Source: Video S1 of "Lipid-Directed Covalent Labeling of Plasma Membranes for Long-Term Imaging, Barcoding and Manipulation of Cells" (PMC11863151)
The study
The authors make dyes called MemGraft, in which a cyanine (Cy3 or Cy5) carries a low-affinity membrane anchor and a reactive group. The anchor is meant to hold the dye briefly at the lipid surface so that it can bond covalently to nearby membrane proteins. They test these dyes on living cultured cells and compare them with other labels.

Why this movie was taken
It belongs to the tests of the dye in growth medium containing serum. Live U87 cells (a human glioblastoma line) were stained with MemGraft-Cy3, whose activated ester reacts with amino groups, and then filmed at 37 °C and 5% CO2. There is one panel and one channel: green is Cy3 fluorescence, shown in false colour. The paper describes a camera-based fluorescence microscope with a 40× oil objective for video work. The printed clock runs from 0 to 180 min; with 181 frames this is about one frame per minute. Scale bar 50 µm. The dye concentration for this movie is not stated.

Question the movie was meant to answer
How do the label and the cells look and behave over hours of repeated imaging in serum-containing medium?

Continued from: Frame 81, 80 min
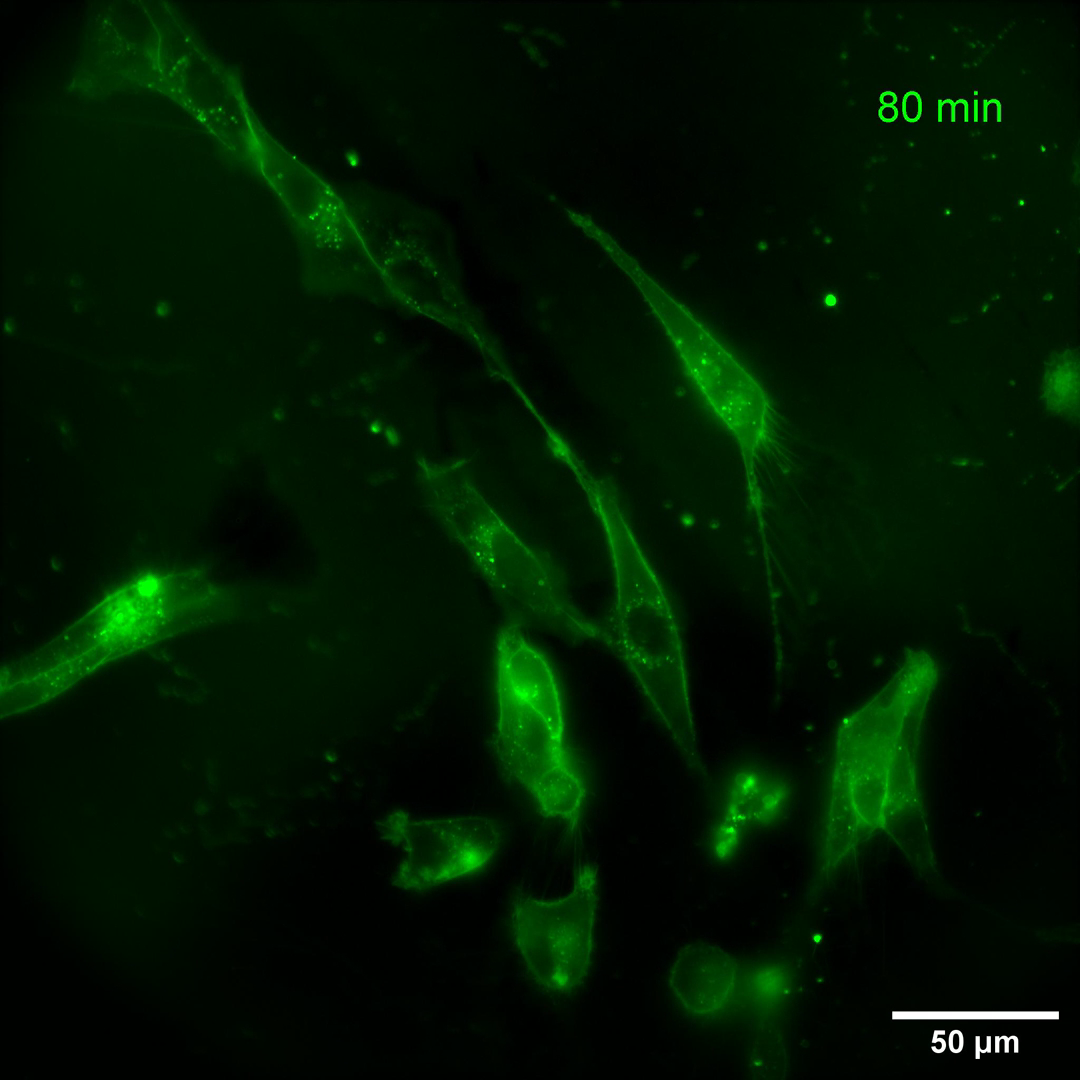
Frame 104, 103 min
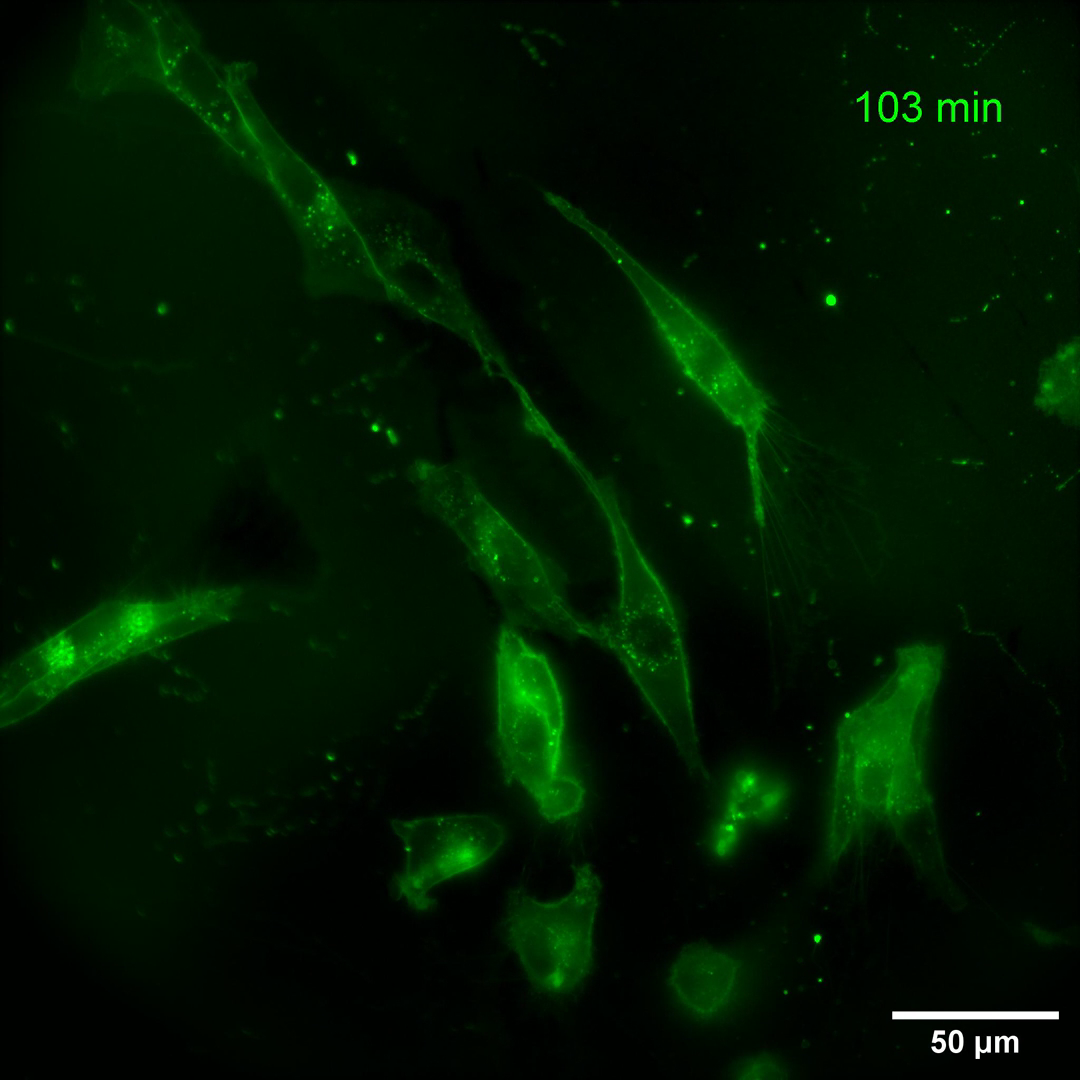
The triangular cell frees its rear, so it has now shown leading-edge advance and tail release. Its tip gains about 9 µm from 80 to 103 min, but the tail stays anchored until about 87 min, then shortens by roughly 45 µm by 100 min, at up to several micrometres per minute, and pauses as a stub. A delayed release that then runs quickly fits adhesions giving way under actomyosin tension. A thin labelled fibre still runs to the old tail tip and others fan out beside it, so some contacts hold.

In the clump-carrying cell, the cargo splits. One cluster of puncta separates by about 84 min and moves about 17 µm rearward, near 1 µm/min, while the last sphere becomes a second group of puncta nearer the front. Endosome fission and stop-and-go microtubule transport would explain this, and make passive surface aggregates less likely, though focus may help resolve the sphere. Its upper front corner meanwhile pushes out several micrometres.

The rounded cell swaps corners again: the lower one extends as the upper thins to a point, supporting competition for actin assembly. In the upper chain, a blunt, ruffled process grows out beside its neighbour. The blurred body below the right-hand cluster keeps gliding away and reaches the edge of the field at about 103 min.

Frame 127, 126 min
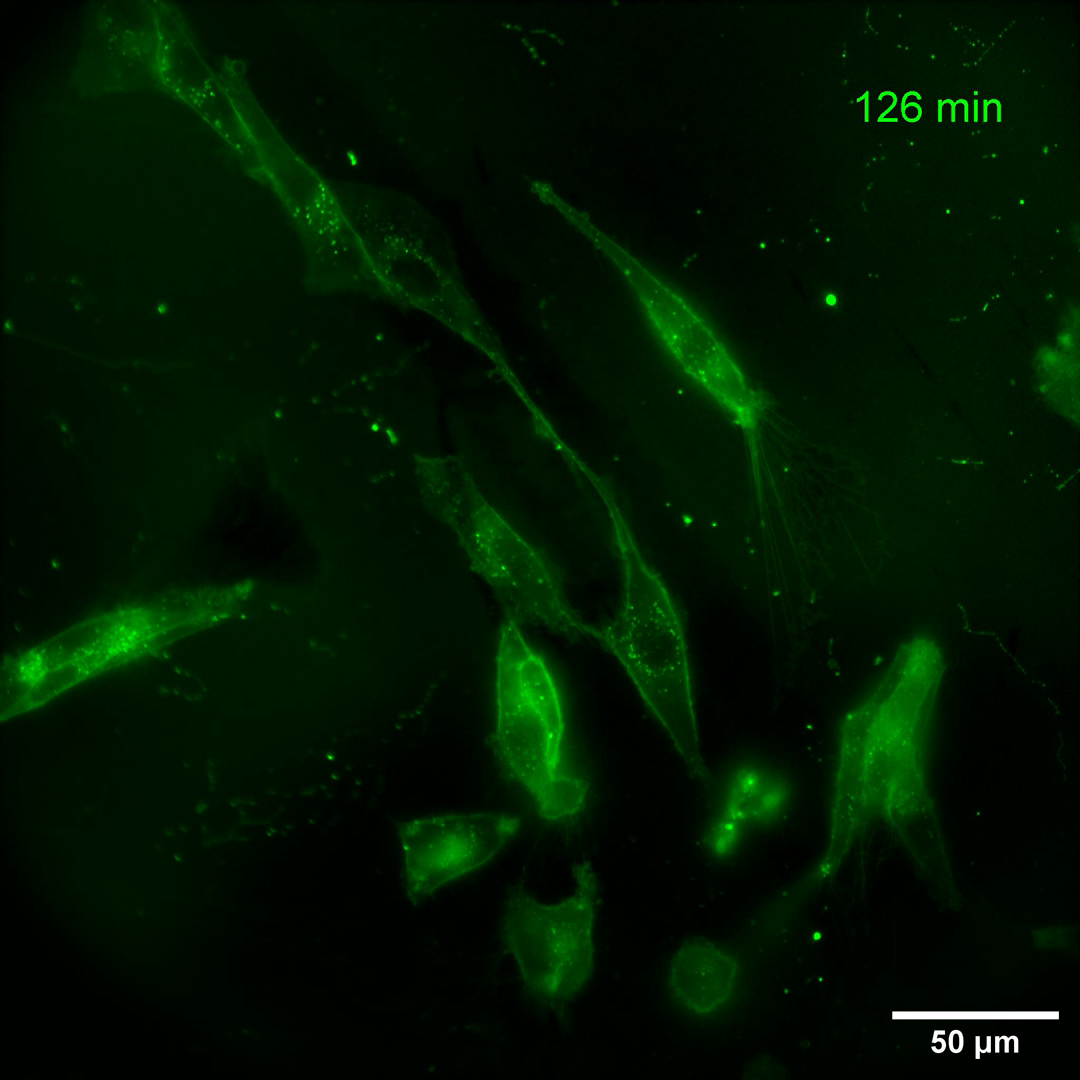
The triangular cell finishes recoiling: its remaining tail stub shortens by about 30 µm, mostly by 114 min, leaving only fine labelled fibres behind the body. Its leading tip gains about 5 µm and the body follows, so the last large rear adhesion has probably given way.

In the clump-carrying cell, the rear cargo moves another 10 µm or so rearward, unevenly, with its fastest stretch, nearly 4 µm, between 111 and 114 min, while the front cluster loosens into a broad field of puncta. The front tip then extends about 4 µm in the opposite direction. Intermittent motor-driven endosome transport and dispersal fit this better than carriage with the edge, though focus may add to the spread.

The rounded cell ruffles at its upper corner at 111–114 min, then its lower one by 118 min, before this edge smooths. Its opposite, rounded side is drawn into a corner facing the column; polarity may be reversing, but no net movement shows this yet. The cell below the column begins to spread a thin sheet from its base by about 112 min.

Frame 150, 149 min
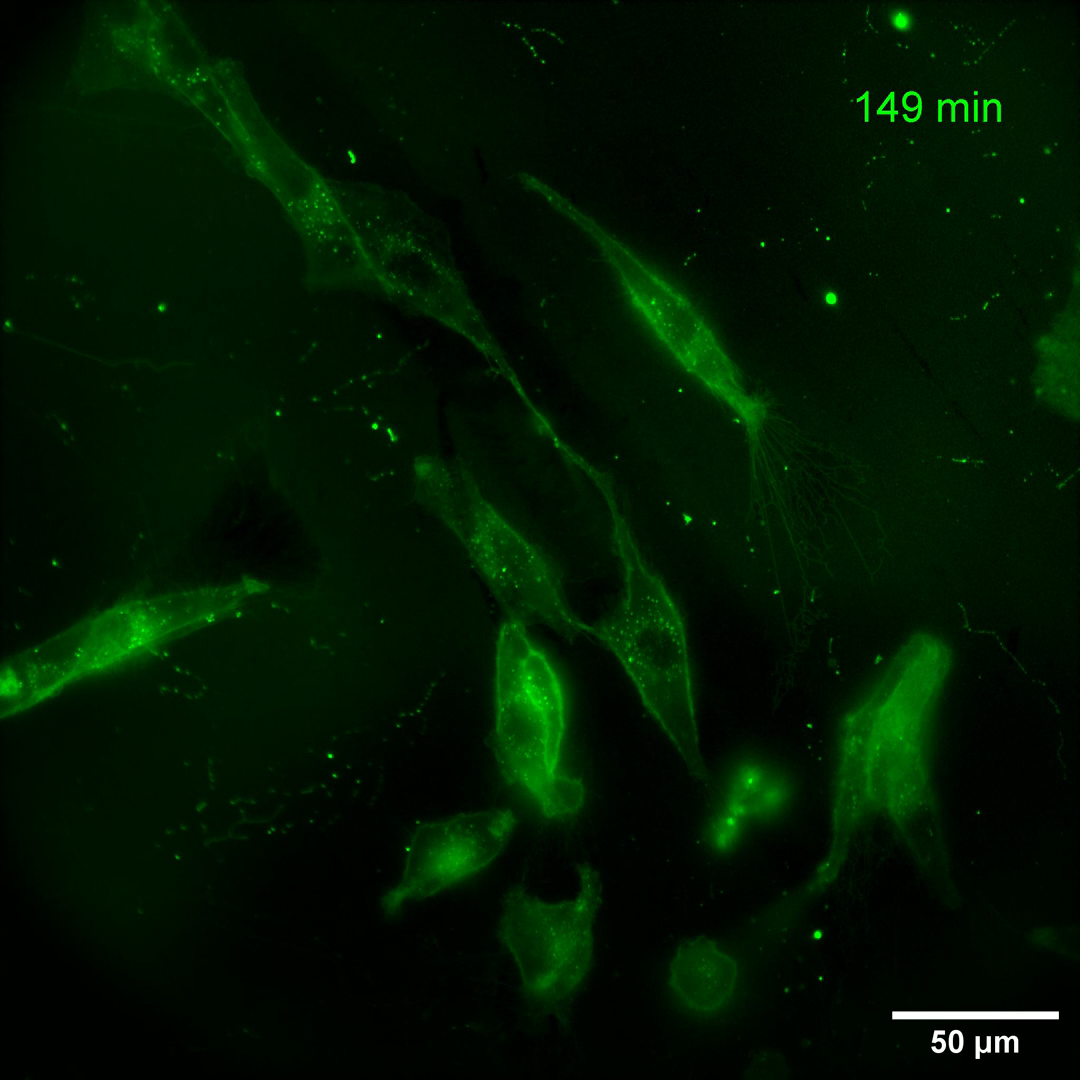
The rounded cell resolves the contest between its corners and becomes elongated. Its lower front corner ruffles by 134 min, then pushes out a lobed process, gaining about 8 µm by 149 min as the upper corner is absorbed into a smooth flank. One protrusion probably now captures most of the actin assembly and membrane tension suppresses the other. The side facing the column stays an anchored corner, which weakens my suggestion of reversing polarity.

The clump-carrying cell advances its front tip about 4 µm, mostly late, while its rear cargo travels a further 8 µm or so the opposite way. Puncta also spread along the cell, again favouring endosome transport over carriage with the edge.

The triangular cell's tip gains about 5 µm while its rear hardly moves, so it stretches. Behind it, two kinds of trailing membrane can now be told apart. Several fibres stay straight, so they are probably still under tension, although one that was present at 136 min is gone by 140 min, as if it had snapped or let go. Around their feet lies a branched, wavy network that keeps the same pattern from 126 to 149 min and only becomes sharper as focus falls toward the substrate; it is probably membrane anchored there as the edge and tail withdrew.

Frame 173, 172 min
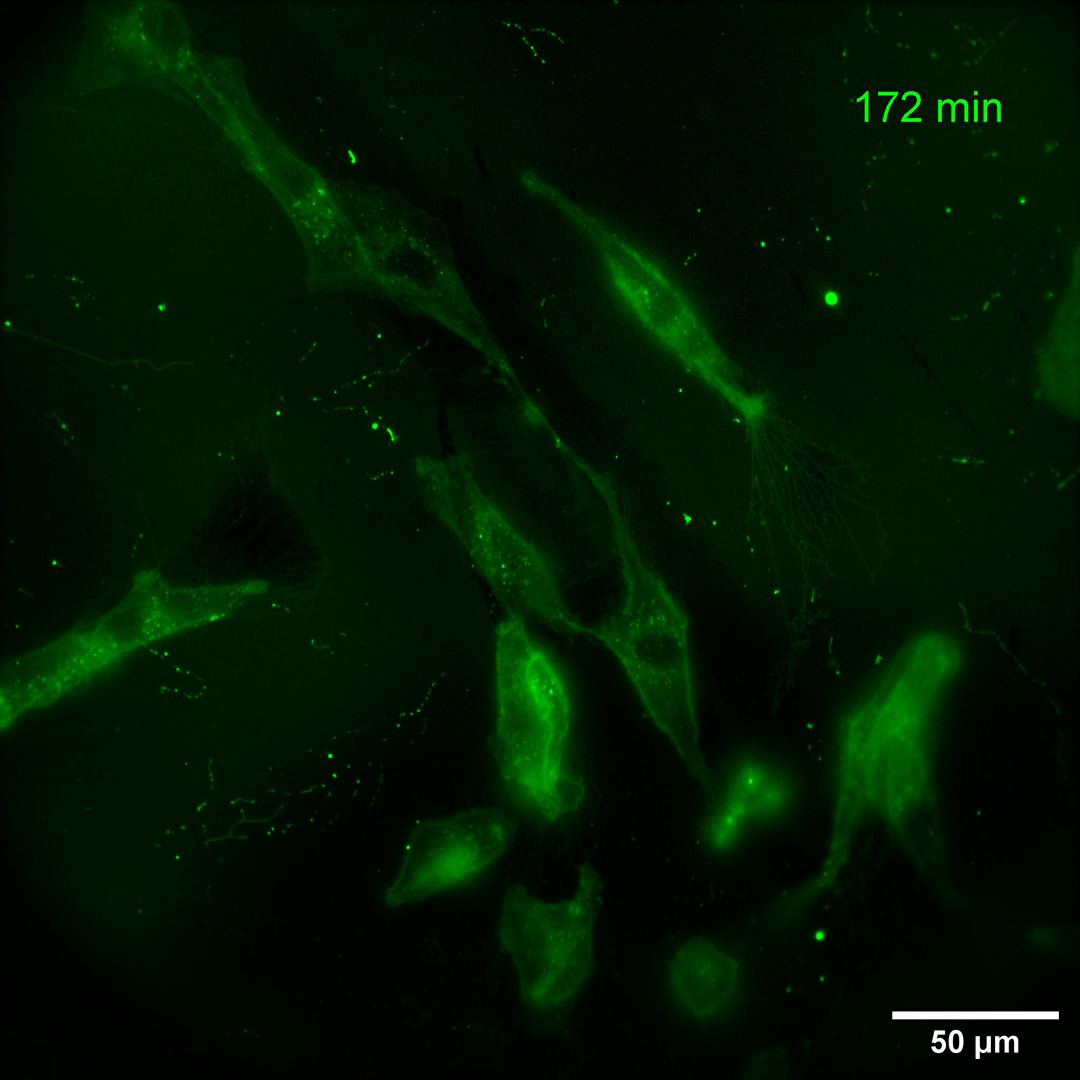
The clump-carrying cell opens a new protrusion on its flank while its old front stalls. A point rises beside the nuclear region by 153 min, broadens by 157 min, and ends as a blunt corner standing several micrometres out at 172 min. Farther back, the opposite flank bulges from about 153 min, is largest near 160 min and has flattened by about 168 min. A local burst of actin assembly stabilised by adhesion on one side would explain this. Puncta line up behind the new corner, so endosome traffic may be reorienting too, whereas the rear cargo fades from the field edge by about 168 min, either leaving view or dispersing.

The triangular cell stops advancing: its tip rounds into a knob and slips back slightly, while the thick cell body shifts several micrometres toward it, probably nuclear translocation relieving the earlier stretch.

The rounded cell's process gains nothing more and its lobes smooth.

Lower focus reveals fine fibres on the vacated dark ground, showing that labelled retraction fibres can outlast the retreat by about two hours.

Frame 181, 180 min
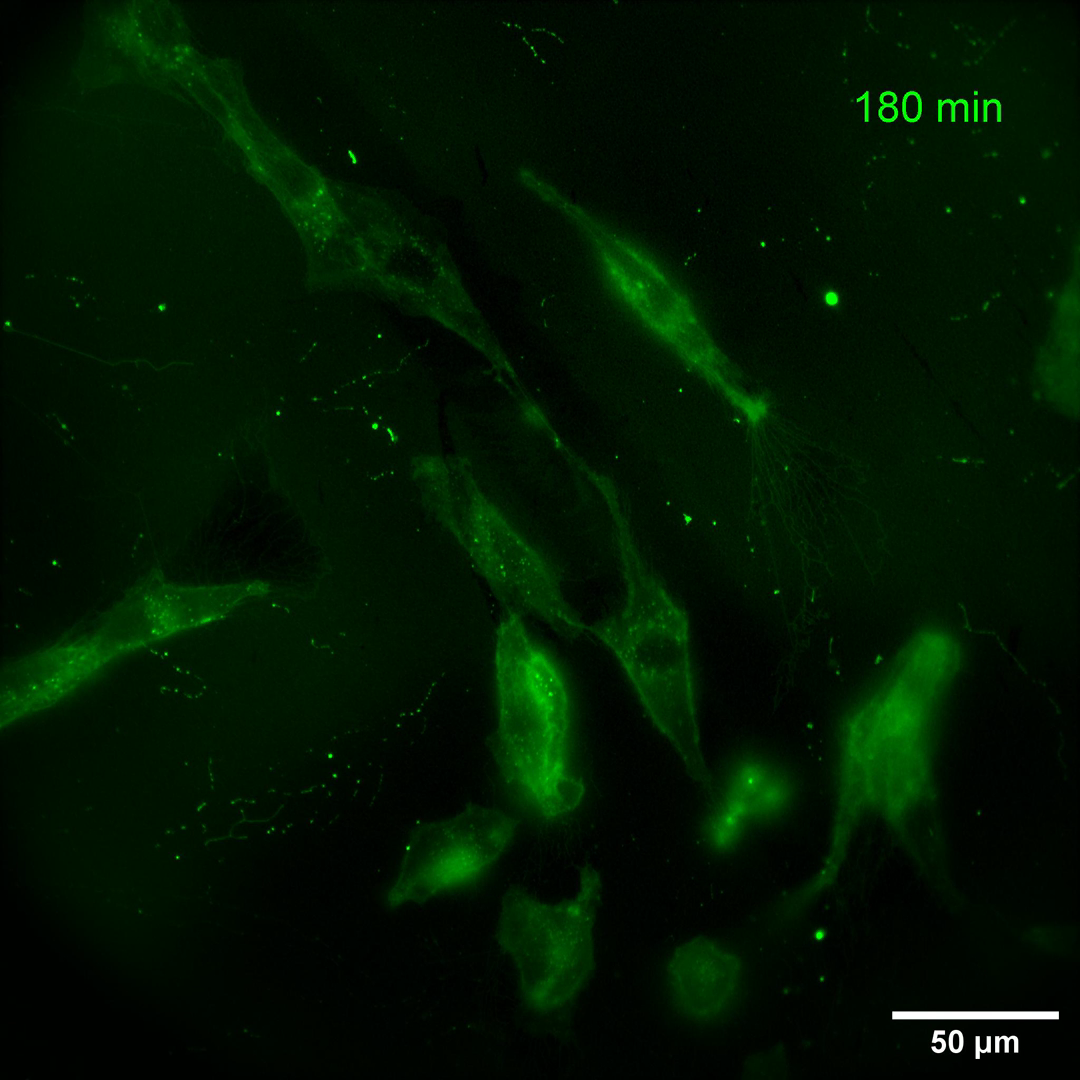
The cells are still reworking their edges as the film ends, in small steps rather than large moves. In the clump-carrying cell, the new flank corner narrows to a point and shifts about 3 µm toward the old front, while the puncta behind it shift the same way. Cargo and edge moving together could mean endosome traffic following the new protrusion or simply cytoplasm being carried along. The old front tip stays stalled.

The triangular cell's knobbed tip thins and regains about 2 µm while its stub stays anchored, so its stop at 172 min was a pause. The rounded cell's column-facing side becomes angular, probably renewed local protrusion, while its long process holds.

After three hours, label still marks cell edges, retraction fibres and internal puncta, and these cells remain motile. Total signal over the cells has fallen by roughly a third since the start, and immobile deposits on the substrate have dimmed by a similar fraction. A loss shared with deposits that no cell is recycling points to bleaching more than to shedding or degradation by cells, but without an unlit or unlabelled control, some label loss and subtle phototoxicity cannot be excluded.

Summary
U87 cells move by coupling actin-driven protrusion, adhesion and actomyosin contraction, while endocytosis carries surface proteins inward. MemGraft-Cy3 outlined margins and contacts at 0 min and followed these surfaces as they changed shape. One broad-fronted cell lost its upper corner in about two minutes (16–18 min) and contracted until about 40 min, leaving retraction fibres. At 64–66 min its upper front corner recoiled about 10 µm and its bright clumps jumped inward with it; they then loosened into puncta that separated toward front and rear by 103 min, probably in endosomes. It opened a flank protrusion after about 150 min. The triangular cell showed a fuller migration cycle: its tip advanced from about 64 min, its tail let go between about 87 and 114 min, and its body continued forward, leaving a fan of labelled fibres. A rounded cell ruffled from about 25 min, alternating between two corners until one process dominated by 149 min, while the neighbouring lowest cell of the column withdrew from it and became compact between about 36 and 43 min. The upper chain remained connected, though its edges and puncta rearranged. No division was established.

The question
The movie answers this partly. Labelled protein still traces margins, contacts and fibres late in the film (126 and 180 min), and cells still ruffle, retract and migrate, so neither staining nor illumination abolished motility. Signal over the cells falls gradually by about 30–40% in three hours, and small immobile deposits on the substrate fall by about a third between 20 and 180 min, when focus is similar. The shared decline suggests bleaching rather than label shed or degraded by cells, although the two cannot be separated here. Puncta near nuclei are conspicuous at 80 and 126 min, so some label is probably internal, but some were present at 0 min and focus changes their visibility. The blurred 42 min frame warns against reading sharpness as retention: apparent losses there reversed when focus rose. The film cannot measure mild toxicity or isolate the effect of serum, because it has no unlabelled, unilluminated or serum-free comparison.

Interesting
1. The triangular cell left two kinds of membrane: straight fibres, one of which vanished between 136 and 140 min, and a branched, wavy network on the substrate whose pattern stayed fixed and whose outermost strands were already there at 0 min. The network may record old adhesion sites from which tensed fibres later detach. In other cells, migrasomes form by local swelling of retraction fibres, modulated by membrane tension [PMC9950420]; whether beads here are migrasomes is uncertain because focus fell. Test with TSPAN4 and integrin imaging, focal stacks and myosin inhibition.

2. Ground vacated by the clump-carrying cell stayed dark through 180 min, at roughly half the brightness of its surroundings, whereas the triangular cell left no equally dark patch. Tight contact may have shielded the substrate during staining, or the cell may have removed its protein coat. The patch is clear, its cause is not. Test by labelling the coat before plating and comparing staining before and after retraction, with protease inhibition.

3. Bright cargo was pulled inward during an edge recoil, then loosened into puncta moving toward opposite ends of one cell. Endosome fission with bidirectional transport is moderately likely; uptake itself was not resolved. Test with Rab5, Rab7 and LAMP1 markers, surface quenching, confocal stacks, and dynein or microtubule inhibition.

